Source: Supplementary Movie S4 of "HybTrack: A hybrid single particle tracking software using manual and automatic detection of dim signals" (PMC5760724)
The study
The authors wrote a MATLAB particle-tracking program that asks the user to locate a particle by hand when automatic detection is ambiguous, and tested it on single mRNAs in live cultured mouse hippocampal neurons.

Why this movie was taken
It is an example of the program's tracking in one dendrite. Neurons come from MCP × MBS mice: endogenous β-actin mRNA carries 24 MS2 stem-loops that bind MCP-GFP, so a bright spot is a labelled mRNA; free MCP-GFP gives background. Widefield fluorescence, shown in grey. Top: raw time-lapse with coloured circles (red, green, blue) on the tracked particles, and a clock. Middle: time-averaged image with traces overlaid. Bottom: kymograph (frames across, position along the dendrite down) with traces in the same colours. Axes are in pixels; no micrometre scale is given. 20 frames per second, 460 frames, 23 s. No drug treatment is stated for this movie.

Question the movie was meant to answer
How does each tracked mRNA particle behave over time in this dendrite, and can it be followed throughout?

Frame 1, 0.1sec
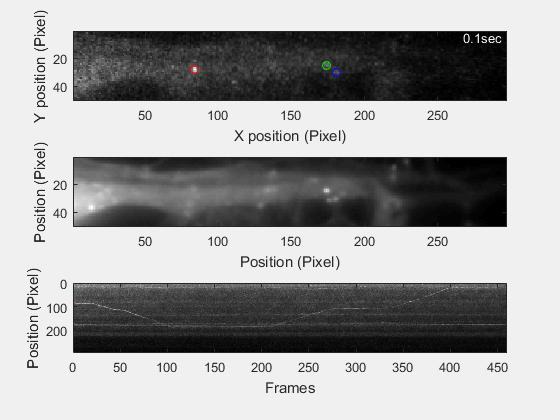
This dendrite of a cultured hippocampal neuron carries β-actin mRNA, which can be translated locally to supply actin to dendrites and spines. MCP-GFP bound to the 24 MS2 stem-loops makes each mRNA a diffraction-limited spot, while unbound MCP-GFP fills the shaft as haze. That haze is strongest at the wider end, which is probably nearer the soma, though the cell body is out of view. From other work, neuronal mRNAs are packaged with RNA-binding proteins into granules that alternate between rest and motor-driven runs. Dendritic microtubules have mixed polarity, and kinesin and dynein can both act on one granule, so runs can go either way.

The movie asks whether individual mRNPs pause, run or reverse, and whether their identity holds when they dim or meet. At 0.1 s the red-circled mRNP is bright and compact within the shaft. The green- and blue-circled particles lie close together farther along, barely above the free-coat-protein haze. One frame cannot show motion, but the kymograph, already covering all 23 s, has a flat line at the red particle's position for roughly the first second, so it is starting in a pause, perhaps tethered or between motor engagements. Its brightness alone does not establish how many mRNAs it holds.

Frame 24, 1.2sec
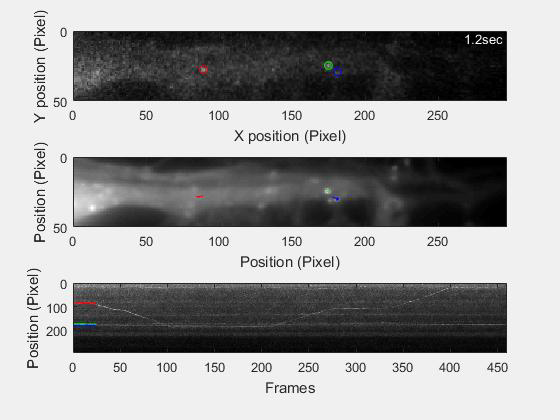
The red mRNP spends most of this interval held in place and then probably begins a run away from the wider, presumably somatic, end of the dendrite. Until 1.0 s it only wobbles back and forth within a few pixels, as expected for a granule tethered to cytoskeleton or held by motors that are not making net progress. Between 1.0 and 1.2 s it shifts several pixels along the shaft, stretching its trace along the dendrite's axis. That step alone is close to the earlier wobble, but the kymograph line bends at this time and keeps sloping the same way, which favours motor engagement on a microtubule over diffusion. Which motor is pulling cannot be told, given the mixed microtubule polarity.

The green mRNP stays put, consistent with anchoring. The blue one makes only short excursions, which could be confined motion or localization error on so dim a spot. The red spot's brightness fluctuates without a trend, so nothing suggests mRNA was lost.

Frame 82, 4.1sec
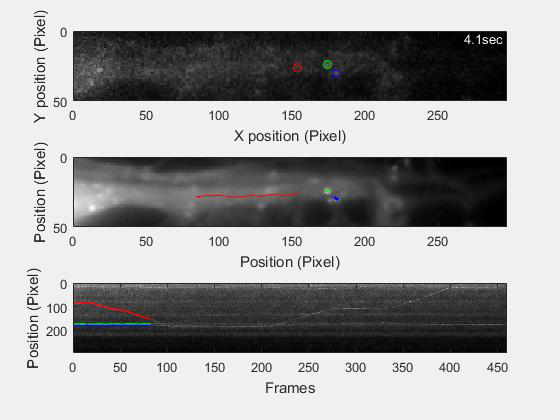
The red mRNP is now clearly being carried along the dendrite, confirming the run suspected at 1.2 s. It covers about 62 pixels in 2.9 s without a visible reversal, along a nearly straight path with only a pixel or two of sideways drift. Diffusion would have spread it back and forth, so motors stepping along one microtubule, or a bundle of them, are the likely cause.

The run is uneven. The mRNP moves at about 22 pixels per second, slows to roughly 6–8 between 2.2 and 2.7 s, then resumes faster than before, at about 27. The slowdown could be an obstacle, a change of track or a brief contest between opposing motors, none of which is resolved here; the faster second phase would fit a change in the engaged motors, their load or the track.

By 3.6 s the particle is dim, perhaps from defocus or motion blur, but the continuous kymograph line supports its identity. The green and blue mRNPs stay in place as it approaches, so bulk flow or stage drift cannot explain the run.

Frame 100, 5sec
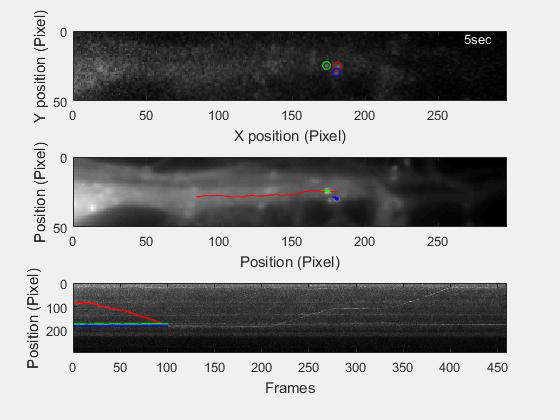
The red mRNP keeps travelling outward along the dendrite and appears to pass the stationary green one without merging with it or dragging it along. It covers about 28 pixels in 0.9 s, slightly faster than its earlier fast phases, and drifts sideways by a few pixels into line with the green particle. The two overlap from about 4.7 to 4.9 s, and by 5.0 s red is about 8 pixels beyond green and next to blue.

Overlapping spots need not touch: the particles could be at different depths or on neighbouring tracks. Red keeps close to 30 pixels per second on both sides of the crossing and emerges where that speed predicts, so it makes no measurable stop there, although the spots cannot be separated during the overlap. An exchange, with red stopping and green leaving, cannot be excluded. Continuous motion through the crossing is the simpler reading, with green probably still anchored. Blue also holds its place, so the passing cargo does not visibly disturb either neighbour.

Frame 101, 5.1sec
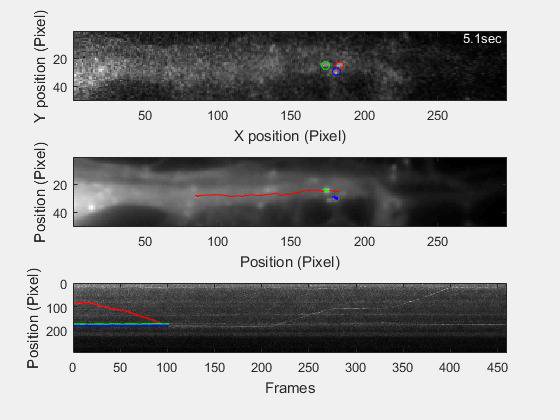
The three mRNPs hardly change in this single frame step of 0.05 s. The red one edges perhaps 2 pixels farther outward relative to green and blue, which stay put. At its recent speed it should have moved about 1.5 pixels, so the step fits continued running, but it is also within localization error and cannot by itself show whether the motors are still pulling. The small gain in separation does fit red having passed green rather than merging with it, though it does not exclude an exchange of identities at the crossing.

The whole dendrite looks brighter, background included, because the display was rescaled; this is not new mRNA or more MCP-GFP.

The untraced part of the kymograph shows no steep line continuing outward from here, only faint, nearly level lines close to these positions. The red mRNP is therefore probably near the end of its run, perhaps about to detach from its track or be captured locally, unless it simply becomes too dim to see.

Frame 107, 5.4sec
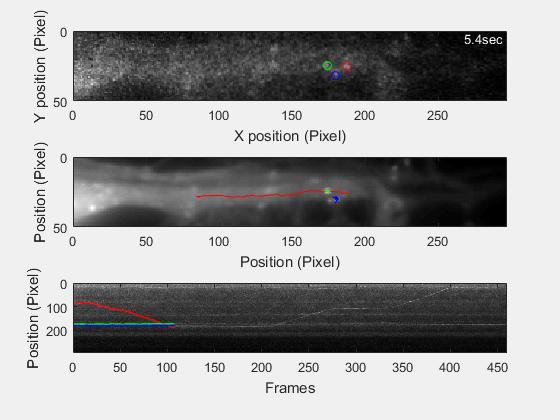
The red mRNP finishes a last short stretch of outward travel and then appears to stall just beyond its two neighbours. It advances about 4 pixels by roughly 5.25 s, near its earlier running speed, so the motors were probably still pulling at 5.1 s. It then makes no clear progress to 5.4 s. Such a brief halt could be motor detachment, an obstacle, opposing motors in balance or capture by a local anchor.

The green mRNP stays fixed, and its gap from red widens to about 13 pixels, supporting two separate particles after the crossing. The blue mRNP shifts 2–3 pixels sideways toward the dendrite's edge and partly returns. On so dim a spot, this could be confined motion or localization error rather than transport.

The kymograph also shows a faint line near these positions that, at about 11 s, slopes back toward the wider end. A particle here may therefore reverse later, but which one is not yet known.

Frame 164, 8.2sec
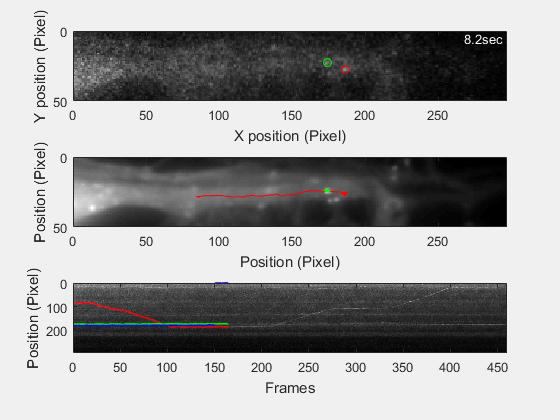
The red mRNP has settled into a pause of nearly 3 s, so its halt at 5.4 s ended the outward run rather than briefly interrupting it. It stays within a few pixels along the dendrite and shifts only 2–3 pixels sideways, as expected for a granule tethered locally or held by motors making no net progress. The green mRNP also remains confined about 12 pixels away, so the two still behave as separate particles.

The blue mRNP slips 2–3 pixels toward the wider end from about 7.0 s, dims, and is no longer circled after 7.5 s. Its kymograph trace at zero is a missing-position value, not transport. A weak uncircled spot then appears about 4 pixels from blue's old position, and some signal remains at that position, so blue probably made a short local move or was joined by a second dim particle, and tracking ended without the signal leaving the site. Complete loss of coat protein or RNA decay is therefore unlikely, although the remaining spots cannot be assigned to blue.

The faint line that reverses at about 11 s continues from red's level, making red the likely candidate.

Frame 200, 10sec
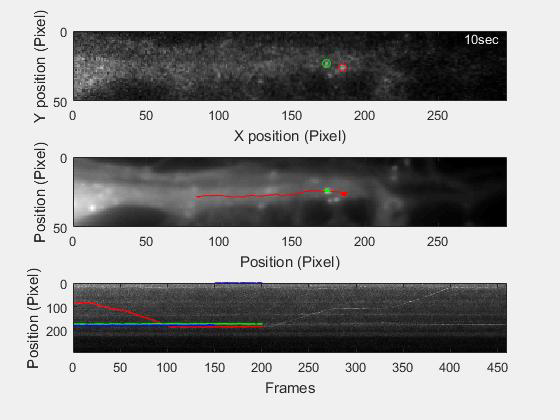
The red mRNP remains paused, now for nearly 5 s, which is slightly longer than its outward run. At its earlier speed it would have covered about 40 pixels in this interval, but it stays within about 2–3. That favours a granule held by an anchor or by motors making no net progress. These frames cannot separate the two, although the brief wobbling seen before the first run shows that being held need not be permanent.

From about 9.3 s the red mRNP sits roughly 2 pixels nearer the wider end, narrowing its gap from the fixed green mRNP to 10–11 pixels. That could be slack in a tether or localization error, and it is too small to count as the start of the return run. The faint kymograph line stays nearly level just past the end of the red trace before sloping back, so the reversal probably has not begun.

The blue mRNP is still untracked, but two dim uncircled spots about 4 pixels apart persist at its site, brightening and blurring from moment to moment. Blue has therefore probably stayed there, although which spot it is, if either, is unresolved.

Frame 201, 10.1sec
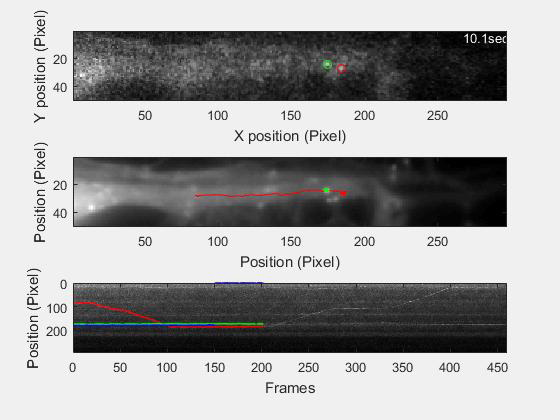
The red mRNP is still paused beside the green one, and nothing in this single frame step of 0.05 s shows that motors have begun to pull it back. The gap between the two narrows by no more than about 1 pixel. At the earlier running speed red would have moved only a little more than 1 pixel, so a slow start cannot be ruled out, but the change is within localization error for spots this dim, and green's position jitters by a similar amount. The direction, toward the wider end, matches the coming slope of the faint kymograph line, yet that line is still nearly level here.

The green mRNP remains confined, consistent with anchoring, and the blue one is still untracked. The brighter, grainier haze along the shaft reflects a redrawn and rescaled display, not an influx of MCP-GFP or new mRNA.

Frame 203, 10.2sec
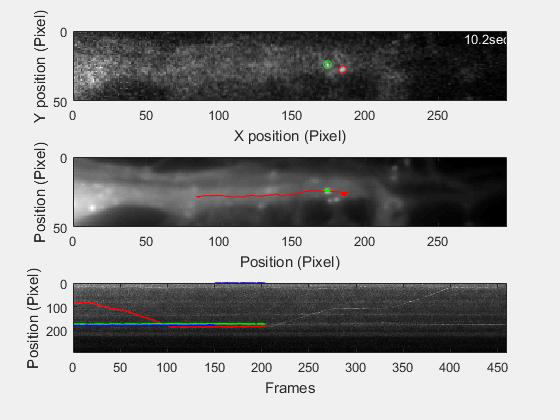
The red mRNP is still paused, and the slight approach toward green at 10.1 s did not develop into a return run. Instead of continuing toward the wider end of the dendrite, red shifts back outward by about 1 pixel, reopening the gap to roughly 10 pixels, while green stays in place. A motor-driven start at its earlier speed should have carried red about 2 pixels the other way, so this back-and-forth is better explained by localization error or slack in whatever holds the granule.

The red mRNP also stands out more clearly from the free MCP-GFP haze than it did 0.1 s ago. That probably reflects camera noise or a small change in focus; mRNA or coat protein joining the particle cannot be inferred from one frame. Its reappearance at the same site does support the tracker still following a real particle. Blue remains untracked.

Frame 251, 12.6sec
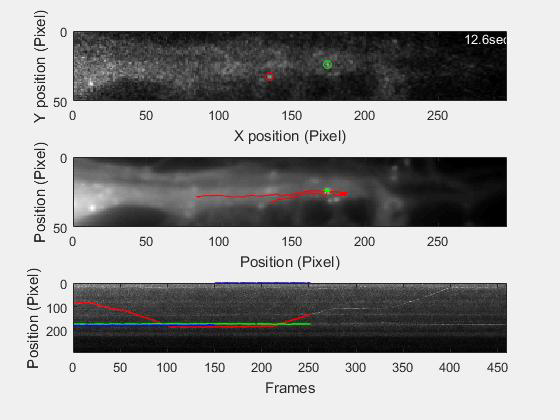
The red mRNP ends its pause of more than 5 s and is carried back toward the wider, presumably somatic, end of the dendrite, confirming it as the particle behind the returning kymograph line. It starts at about 10.6 s, overlaps the fixed green mRNP near 11.0 s, then covers about 40 pixels by 12.6 s at close to 25 pixels per second. That is within the range of its outward run, a little below its fastest phase, with no visible slowing after the crossing.

Such a persistent reversal again points to motors and shows that whatever held the granule was reversible. Its return path diverges from the outward one by about 5 pixels, so it is probably using another microtubule. Either the opposite motor took over or the same motor engaged a track of opposite polarity; the movie cannot say which.

Steady progress through the overlap favours red passing green, though an exchange of identities remains possible. Green stays anchored. Blue remains untracked, but with red gone two small, stationary spots stand out at blue's site beside green, so signal persists there while red leaves.

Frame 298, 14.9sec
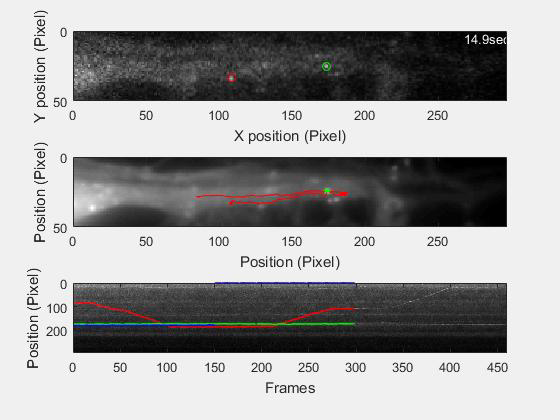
The red mRNP finishes its return run and pauses again, this time partway back, so the same particle now shows a second cycle of transport and arrest. It covers about 26 pixels toward the wider end by 13.8 s, at about 20 pixels per second, somewhat slower than earlier in this run, then stays within about 2 pixels along the dendrite until 14.9 s. It stops about 23 pixels short of its starting point, along a path several pixels to the side of the outward one. Motor detachment, an obstacle, the end of a microtubule or local capture could each cause this.

The spot is faint as the run ends and clearer while paused. At about 1 pixel per frame, motion blur is modest, so focus or noise probably contributes.

The green mRNP remains anchored, and blue is untracked. Ahead, the level kymograph line fades before a sloping one resumes toward the wider end, suggesting another run, though that gap leaves identity uncertain.

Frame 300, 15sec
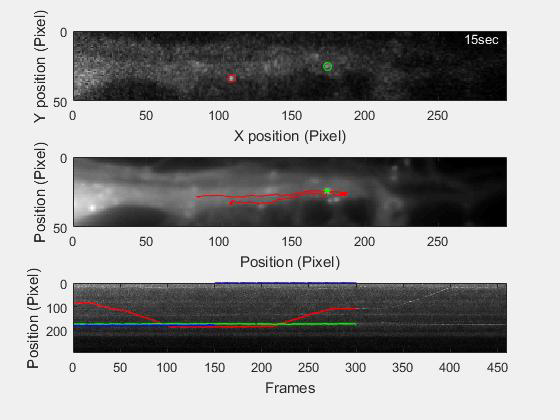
The red mRNP stays paused partway back toward the wider end, and nothing in this 0.1 s suggests that transport has resumed. At its running speed it would have moved 2–2.5 pixels along the dendrite, but its position along the shaft changes by less than a pixel. The roughly 1-pixel sideways shift is within localization error. The pause has now lasted about 1.2 s, consistent with a local tether or with motors making no net progress. The spot remains compact and distinct from the MCP-GFP haze, so its identity is secure here.

The kymograph's level line ahead fades at about 15.5 s, and a sloping line appears near 17.5 s, about 20 pixels closer to the wider end. A particle leaving red's site near 16.8 s at its usual speed could join the two, so red is a plausible but unproven candidate.

The green mRNP also stays in place, consistent with anchoring, and blue is still untracked.

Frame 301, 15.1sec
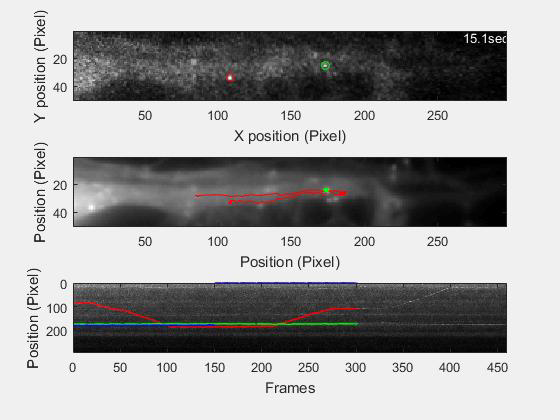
The red mRNP remains paused, with no sign that motors have restarted. Its position along the dendrite changes by less than a pixel, but this is a single frame step of 0.05 s in which its earlier running speed would have carried it only about 1 pixel, so the step adds little by itself. It has now been held for about 1.3 s, still consistent with a local tether or motors making no net progress. The green mRNP shifts by only about 1 pixel, within localization error, so it still appears anchored, and blue is still untracked. Red and the surrounding MCP-GFP haze both look brighter because the display was rescaled, so this is not evidence of added mRNA or coat protein.

A faint, uncircled spot lies about 25 pixels from red toward the wider end, at a site also visible in the time average. It could be another stationary mRNP or simply a local concentration of coat protein. Because the later sloping kymograph line starts close to this position, a particle already there is an alternative to red as the source of that run.

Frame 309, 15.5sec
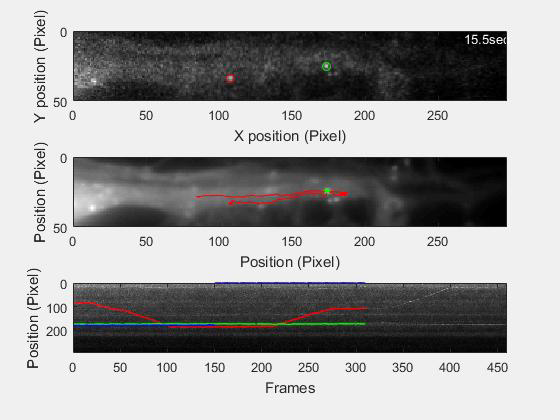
The red mRNP remains paused, now for about 1.7 s, and dims briefly without leaving its site. Its contrast falls by roughly 40% around 15.2–15.3 s, though it stays above the MCP-GFP haze, and it shifts 1–2 pixels toward the wider end; by 15.4 s it is bright and compact again within about a pixel of its earlier position. Such quick recovery in place fits a small focus change or noise and a less precisely localized spot, rather than RNA decay or a new run. The pause is still compatible with tethering or with motors making no net progress.

The green mRNP also stays anchored. Faint uncircled spots beside it, close to where blue was last followed, suggest that blue may have persisted there too dim to track, although their identity is unproven.

The suspected spot ahead of red at 15.1 s does not persist as a compact particle. It now looks more like locally concentrated coat protein, weakening it as an alternative source of the later run.

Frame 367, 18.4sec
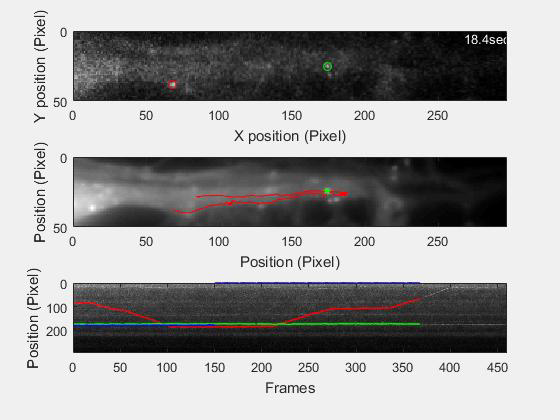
The red mRNP leaves its second pause at about 16.8 s, after roughly 3 s, and is carried farther toward the wider, presumably somatic, end. It covers about 37 pixels by 18.4 s, at 25–28 pixels per second and then about 22, again as expected for motor transport. It passes its starting level near 17.6 s, so this dendrite has not retained it farther out over this period.

Its path curves along the dendrite's margin, about 11 pixels to the side of the outward route, probably because it is following a different, peripheral microtubule. The mRNP is intermittently faint from about 15.6 to 17.4 s, nearly lost at moments around 15.8–16.0 s while still paused, then sharp, helped by better focus or the thinner MCP-GFP haze at the edge. The faint departure makes identity less secure, but the position advances steadily from the pause site, the timing and speed fit, and no bright spot remains behind, making red the likely source of the later kymograph line.

The green mRNP remains anchored; blue is untracked. The line ahead predicts more inward travel.

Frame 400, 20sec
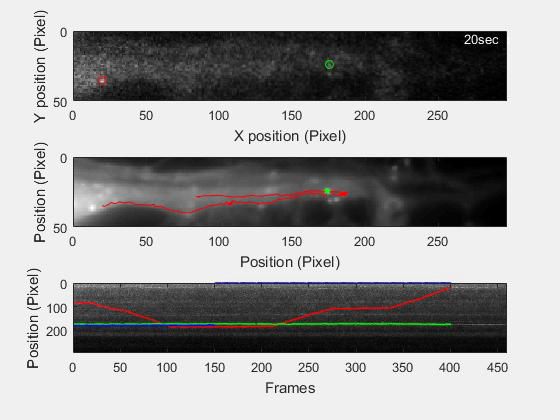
The red mRNP continues its third run, travelling deep into the wider, presumably somatic, end of the dendrite. It covers about 48 pixels in 1.6 s, close to 30 pixels per second, slightly faster than most of its earlier running. The particle now lies about 65 pixels inward of its starting site, so its net movement over the movie has been retrograde if that end is somatic. Its path follows the curved margin of the widening shaft, consistent with motors on a peripheral microtubule.

Over the last 0.2 s or so it slows and turns slightly sideways, and the kymograph line becomes nearly level ahead, so red is probably about to pause. A second, uncircled spot lies about 6 pixels farther inward. That spot has been there since the start of the movie, long before red arrived, so it is a separate stationary structure, perhaps another mRNP or a coat-protein cluster.

The mRNP fades near 18.9 and 19.8 s but reappears on course, supporting its identity despite the stronger MCP-GFP haze. The green mRNP stays anchored; blue remains untracked.

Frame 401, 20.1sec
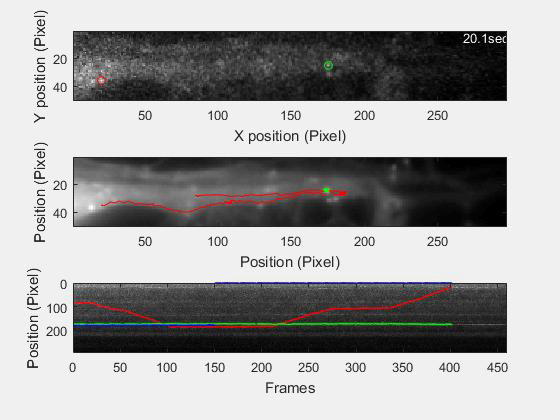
The red mRNP makes no measurable progress in this single frame step of 0.05 s, which weakly supports the slowing suspected at 20 s. At its recent speed it should have moved about 1.5 pixels toward the wider end of the dendrite, but it stays within about a pixel along and across the shaft. Its motors may be stalling or letting go, although a step this small is close to localization error, so a true pause is not yet established. If it is stopping, it does so about 6–7 pixels short of the long-lived uncircled spot farther inward, so it has not merged with that structure.

The green mRNP remains in place, consistent with anchoring, and blue is still untracked. The brighter MCP-GFP haze again reflects display rescaling, not added coat protein.

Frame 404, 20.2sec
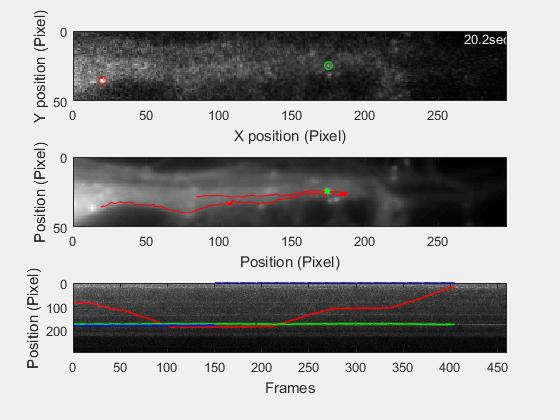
The red mRNP has now probably stalled, strengthening the pause that was only tentative at 20.1 s. At its recent speed the motors would have carried it another 4 pixels or so toward the wider end of the dendrite, but it wobbles within about 1 pixel and finishes with no net advance. The compact spot now stands out better from the MCP-GFP haze, so poor localization is a less likely reason for the lack of progress. An obstacle, opposed motors or release from the microtubule could each stop it. The halt is still shorter than the slowdown within its first run, so it may be an interruption rather than the end of this run. Red remains about 6 pixels short of the time-averaged bright spot.

The green mRNP still appears anchored. A faint uncircled speck recurs beside it, near where blue was last followed, so blue may persist untracked, though its identity is unproven.

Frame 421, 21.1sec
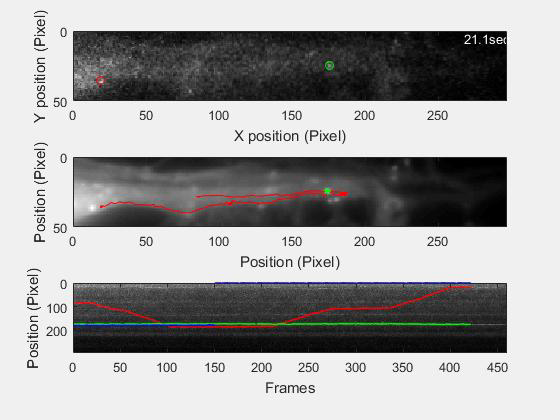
The red mRNP has now settled into a third pause, so the halt suspected at 20.2 s ended its inward run rather than briefly interrupting it. At 25–30 pixels per second it would have left the field at the wider end of the dendrite by now. Instead it stays within about 2 pixels for roughly 1.1 s, about twice as long as the slowdown in its first run, and its kymograph trace has turned level. Local tethering, opposed motors or release from the microtubule followed by capture all remain possible. The spot dims near 20.5 and 20.9 s but returns at the same site, which supports its identity.

Red and the long-lived uncircled spot now lie side by side about 6 pixels apart, both stationary and still resolvable as two. Red has therefore paused near another stationary structure without visibly joining it.

The green mRNP stays anchored. Signal persists at blue's site beside it, dipping after about 20.8 s but still above the haze, so blue has probably remained there untracked.

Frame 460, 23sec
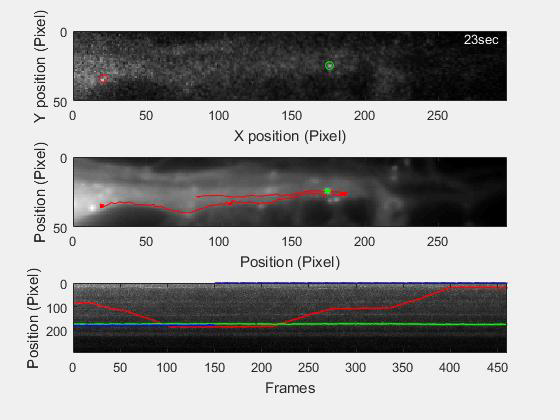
The red mRNP stays in its third pause to the end of the movie, now about 3 s and similar in length to its second. It wobbles within 2–3 pixels and finishes perhaps 1–2 pixels farther outward, which fits a tethered granule or motors making no net progress rather than a new reversal. It is low in contrast against the MCP-GFP haze and dims for a few frames at a time, but it is clear at about 22.3 s and keeps returning at the same site, so its identity is reasonably supported.

Over 23 s, red made one outward run and two inward ones separated by pauses, ending about 65 pixels inward of its start. The green mRNP stayed anchored throughout, so transport differs from particle to particle, probably through each granule's motors and tethers.

Two dim spots remain at blue's site beside green, the one nearer the wider end being the brighter, so blue probably persisted there after its tracking stopped, although neither spot can be identified with it. Red and green can therefore be followed throughout, less securely at crossings and dim moments; blue's track cannot.

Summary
In dendrites, β-actin mRNA travels in mRNPs that alternate between motor-driven runs and anchored rests, potentially supplying local translation. Here one mRNP (red) did both, while its neighbour (green) stayed in place for 23 s. In other neurons from the same mouse model, about 82% of β-actin mRNPs made no run within a minute, and runs went either way equally often [PMC10946522], so red is an active particle and green a typical one.

Red rested for about 1 s, ran outward roughly 100 pixels, crossed green at 4.7–4.9 s and stopped just beyond it near 5.3 s. After more than 5 s it reversed at about 10.6 s, ran toward the wider, presumably somatic, end and paused from 13.8 to 16.8 s. A second inward run ended near 20 s, about 65 pixels inward of its start, where red stayed. Runs proceeded mostly at 20–30 pixels per second, with one slowdown to about 6–8 at 2.2–2.7 s. This persistence favours motors on microtubules over diffusion, and green's immobility excludes bulk flow or stage drift. Neither motors nor anchors were labelled. Blue stayed confined until tracking ended at about 7.5 s, just after a shift of 2–3 pixels; dim spots then remained at its site to the end. Translation was not measured.

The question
The movie answers it partly. Red shows rest, outward transport, a long pause, reversal and stepwise inward transport, seen in the frames at 0.1, 5.4, 12.6, 18.4 and 23 s and in the completed kymograph. Green is confined throughout. Both are traced to the end, but red's identity is less secure where it overlaps green (4.7–4.9 s and about 11.0 s) and when it is intermittently faint (15.6–17.4 s, and briefly within its last pause). Its speed is similar before and after each crossing, which favours passing over an exchange. Blue's track ends: its trace at zero after about 7.5 s marks missing positions, not movement. Two dim, uncircled spots about 4 pixels apart persist where it was last followed, so it probably stayed there, but which spot is blue is unresolved.

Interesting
1. *Separate routes.* Red returned up to 11 pixels to the side of its outward path, along the dendrite's margin. It may have switched microtubules. The separation is clear; the cause is probable. Test: image microtubules and their polarity alongside the mRNA.

2. *Reversal after a pause.* Red reversed only after more than 5 s at rest, yet resumed inward after the next pause without changing direction. Pauses may let motors or tracks be exchanged without fixing direction. Confidence is low, from one particle. Test: track many mRNPs while acutely inhibiting kinesin or dynein.

3. *Possible docking sites.* Red's longest pause was within about 13 pixels of green and of the lasting spots at blue's site, and its final pause was about 6 pixels from an uncircled spot present since the start. Shared anchors could hold several mRNPs, but chance is equally possible, and the uncircled spots may not be mRNA. In axons of these neurons, β-actin mRNA docks mostly in actin-rich patches [PMC9804286]; whether the same happens here was not tested. Test: map pauses across many dendrites against spine, actin and translation markers, comparing them with randomized positions.

